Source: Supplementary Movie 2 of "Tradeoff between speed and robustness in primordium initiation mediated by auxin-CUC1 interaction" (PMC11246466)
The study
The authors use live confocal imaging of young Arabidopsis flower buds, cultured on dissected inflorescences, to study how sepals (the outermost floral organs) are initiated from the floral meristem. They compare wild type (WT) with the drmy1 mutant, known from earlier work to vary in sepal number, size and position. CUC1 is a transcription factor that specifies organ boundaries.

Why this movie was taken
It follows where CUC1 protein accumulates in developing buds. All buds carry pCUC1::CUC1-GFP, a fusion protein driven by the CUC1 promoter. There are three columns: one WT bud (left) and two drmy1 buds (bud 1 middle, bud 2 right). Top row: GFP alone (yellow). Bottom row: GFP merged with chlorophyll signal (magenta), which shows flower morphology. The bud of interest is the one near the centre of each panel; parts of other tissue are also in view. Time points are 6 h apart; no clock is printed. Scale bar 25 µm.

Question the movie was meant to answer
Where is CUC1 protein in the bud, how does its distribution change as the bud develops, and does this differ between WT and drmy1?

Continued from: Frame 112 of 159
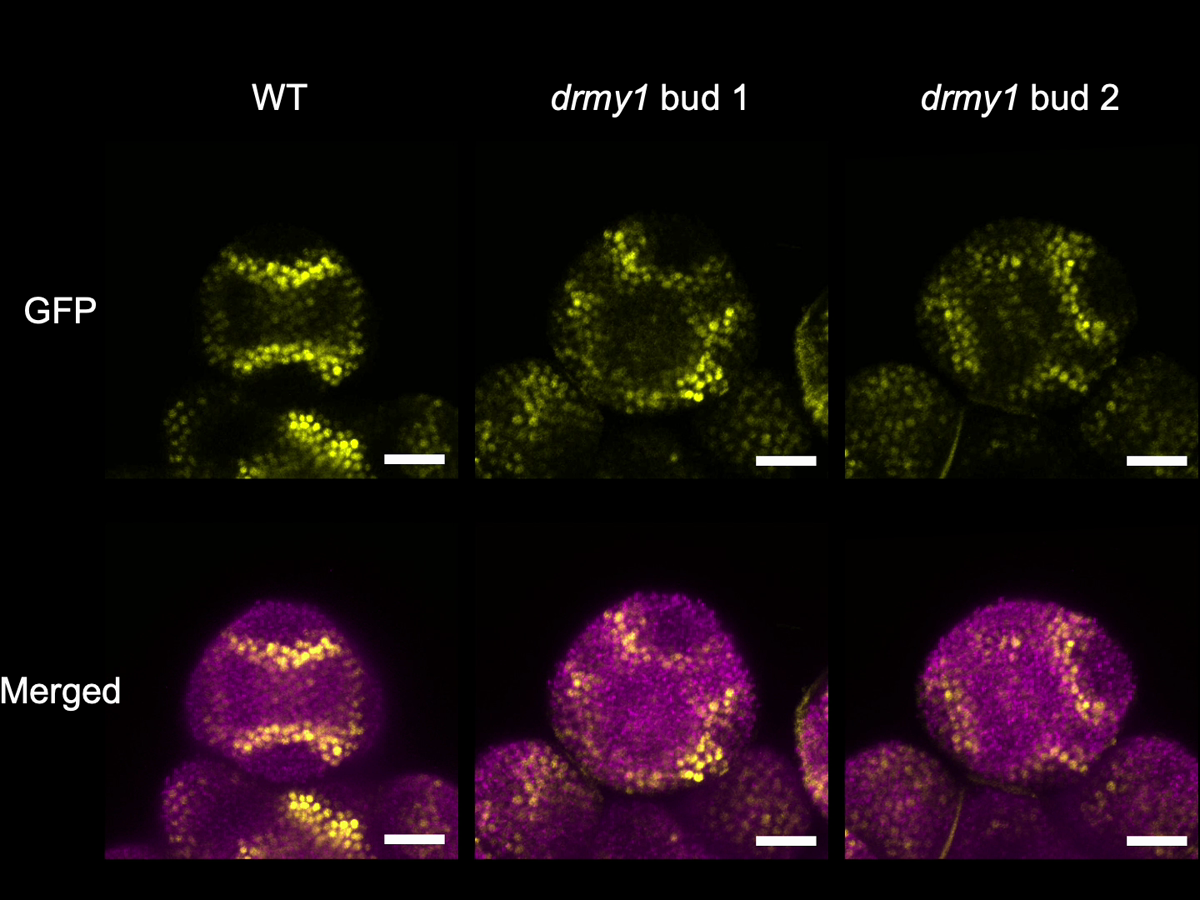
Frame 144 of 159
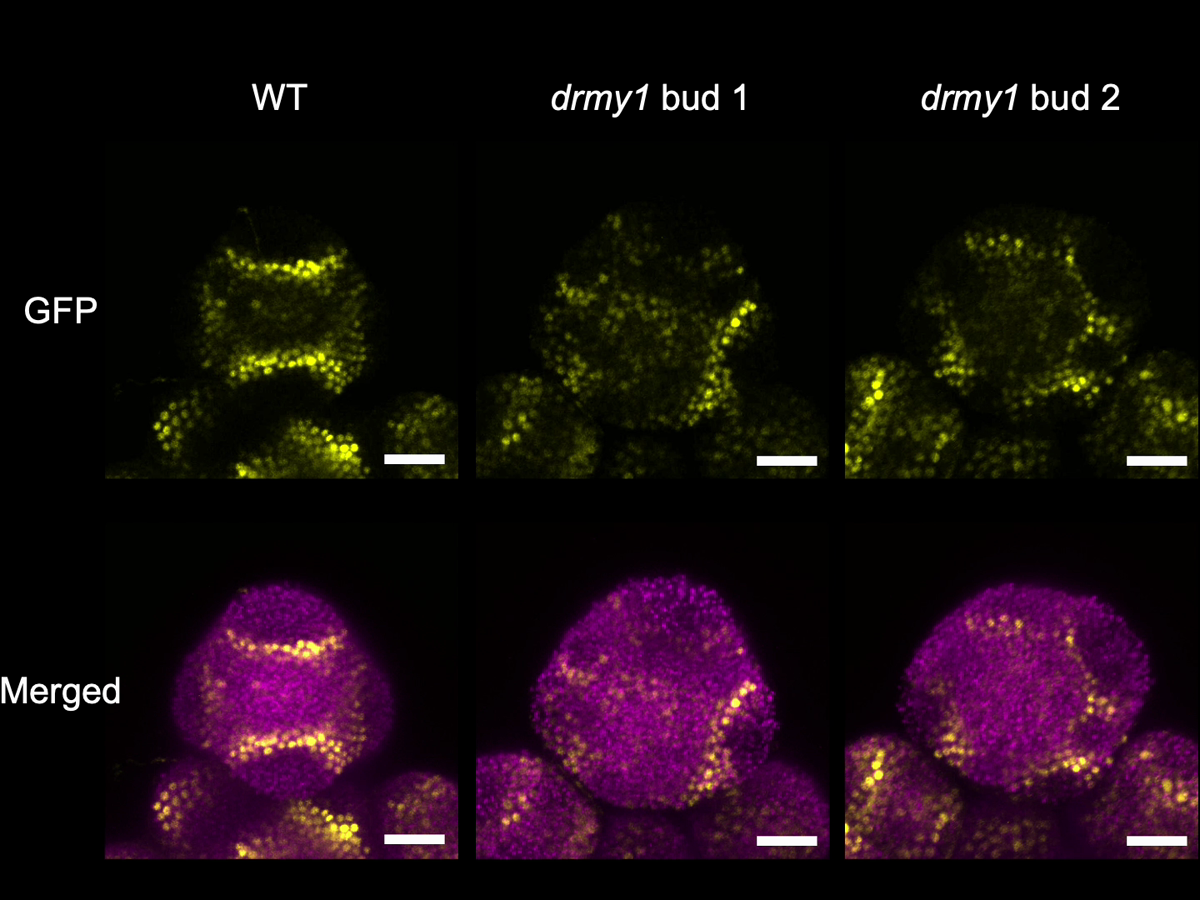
The WT bud is turning its CUC1 pattern into separated organs, while the mutants keep redrawing theirs. Over probably two 6 h steps, WT's outer and inner bands narrow from about 9-11 to 6-7 µm, one to two rows of bright nuclei behind CUC1-poor sepal territories, which now look like bulges. In the second step one flank regains CUC1 clearly and the other recovers slightly as the bud widens beyond them, supporting my guess that lateral sepals arise outside the flanks.

In drmy1 bud 1, the boundary edging the off-centre outer patch fades to a few weak nuclei. It was either unstable or has dispersed as the outer tissue grew, since a faint row of positive cells now lies closer to the centre. On the flank opposite the bright inner corner, a short curved band appears in the first step around a small CUC1-poor patch, then dims. The inner-corner cluster extends into an oblique band behind a protruding CUC1-poor patch, a likely sepal primordium. Bud 2 forms an irregular polygon: loosely scattered outer cells gather into a short band, one flank retreats to an inner corner, and the spur already on the other flank now separates two unequal territories.

Younger neighbours of bud 2 brighten, arguing against general signal loss there. Unstable boundary placement could thus produce variable sepal number and size.

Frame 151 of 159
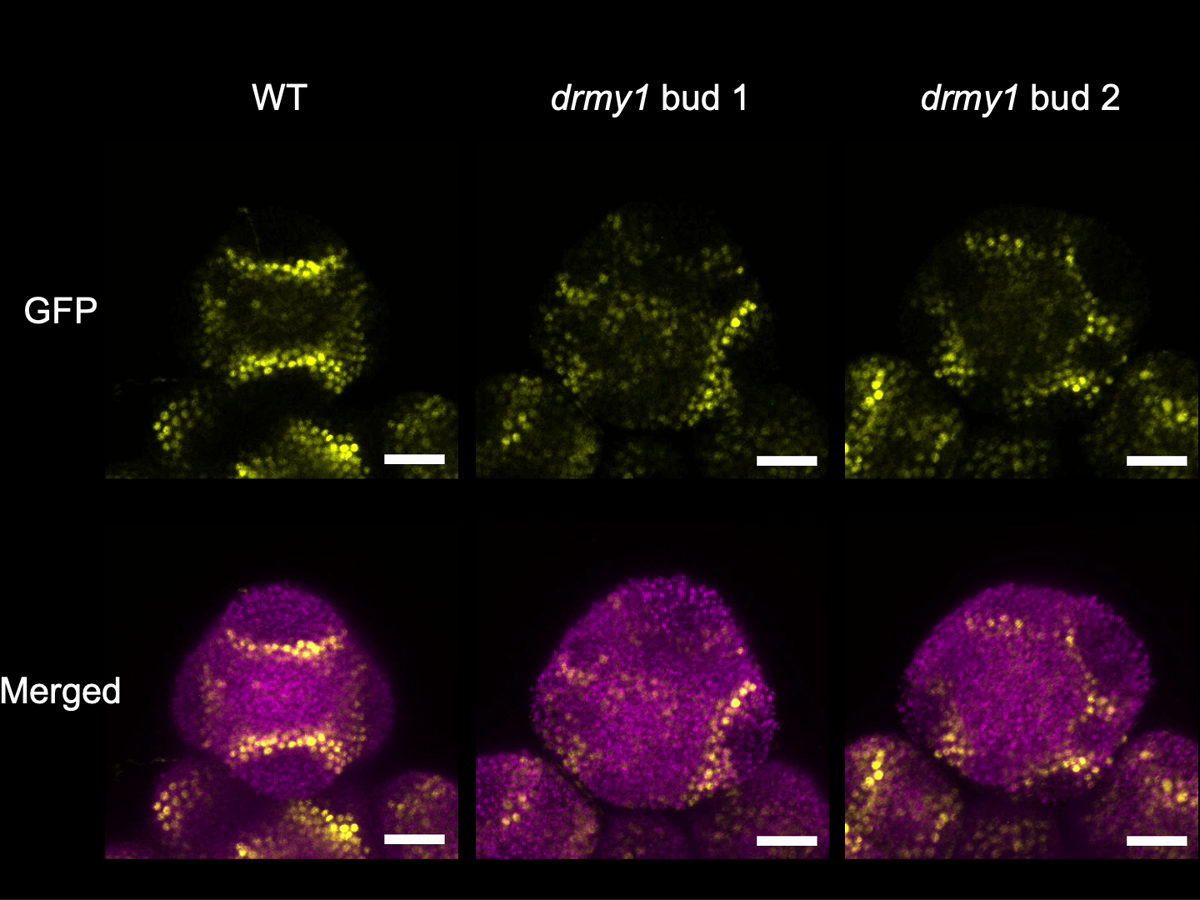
The buds have not changed: the same CUC1-positive nuclei hold the same positions and relative brightness in all three. This is almost certainly the same 6 h sample still on display, so the match is not evidence that the boundaries have stabilised, least of all in drmy1, where they were still moving at the previous step.

The state reached therefore stands. WT cells confine CUC1 mainly to two opposed bands behind the outer and inner sepal territories, with weaker flanks inside the widening lateral margins. In drmy1 bud 1, only the oblique band behind the protruding territory is strong, while scattered, weakly positive cells persist across the centre and opposite flank. In bud 2, CUC1-rich segments of unequal length and strength surround a cleared centre. Both mutants thus still make CUC1 and can concentrate it locally; what differs from WT is where, and how evenly, they do so.

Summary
CUC1 marks cells where growth is restrained so that neighbouring organs stay separate. CUC1-GFP reports the balance between protein synthesis and loss. The movie holds ten samples, each shown for about 16 frames; at 6 h apart they span 54 h.

At 0 h, CUC1 fills nuclei across much of all three smooth domes. WT cells lose it centrally by 6-12 h, while the flanks hold or gain it, then gain it on the outer side at 18 h. A transient bridge crosses the centre at 24 h. By 30-42 h, CUC1 is concentrated in opposed outer and inner bands, and by 54 h these lie behind CUC1-poor territories that look like bulging sepals, with weaker flanks inside the widening lateral margins.

The drmy1 buds stay broadly positive for longer. Bud 1 forms an off-centre outer boundary at 24-42 h that later fades, while an oblique one lengthens and persists and a short curved one appears on the opposite flank at 48 h. Bud 2 switches its enriched flank by 24 h, regains the first and clears its centre by 30 h, and ends with an irregular polygon.

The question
CUC1 begins as broad nuclear protein and resolves into boundaries through local loss and renewed accumulation. In WT these become symmetrical outer and inner bands with weaker flanks (frames 64, 112 and 151). In drmy1, CUC1 remains diffuse for longer (frames 31 and 64), then concentrates in uneven segments whose positions differ between buds and change over time (frames 112 and 151). This fits other reports that CUC1 is stronger and more widespread in drmy1, with late and variable sepal initiation (PMC12338598).

For these three buds the movie answers clearly where CUC1 is and how it differs. It answers only partly for the genotypes, with one WT and two mutant buds, unmatched starting stages and possible tilt. It does not show the upstream cause or the final sepal number.

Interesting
1. WT central cells lose CUC1 by 12 h, regain it by 24 h, then lose it again. This could reflect two regulatory phases, perhaps with changing hormone inputs. In a separate WT bud carrying the CUC1 promoter reporter, the centre also starts low between two lateral fields, rises and later falls partly, without so distinct a bridge, so transcription probably contributes. I am fairly sure of the sequence, but not its generality or cause. Test it in more buds, imaging both reporters together with hormone reporters and a miR164-resistant CUC1.

2. Both drmy1 buds start smaller yet end about 100 µm wide, against 90 µm in WT. Bud 2 clears its centre at about 81 µm and bud 1 at 75-81 µm, wider than the 72 µm at which WT first clears but similar to the 77-83 µm of its second clearing. Whether growth is uncoupled from patterning therefore depends on which WT phase is the right match. The final size difference is clear, but stage and tilt affect width, so my confidence in uncoupling is low. Test with 3D segmentation of many staged buds.

3. In bud 1, the outer boundary nearly disappears between 42 and 54 h while another lengthens and persists. Boundaries may compete, or need sustained upstream cues, or this one may have dispersed as the outer tissue grew, because a faint row of positive cells remains closer to the centre. In drmy1, impaired translation is reported to raise cytokinin and lower auxin signalling (PMC12338598), and a separate drmy1 bud with an auxin reporter shows scattered maxima around its rim where a WT bud has four focused ones. The loss is clear, but its mechanism is a guess. Test by tracking cell lineages with CUC1 and auxin or cytokinin reporters together, then following those buds until sepals form.

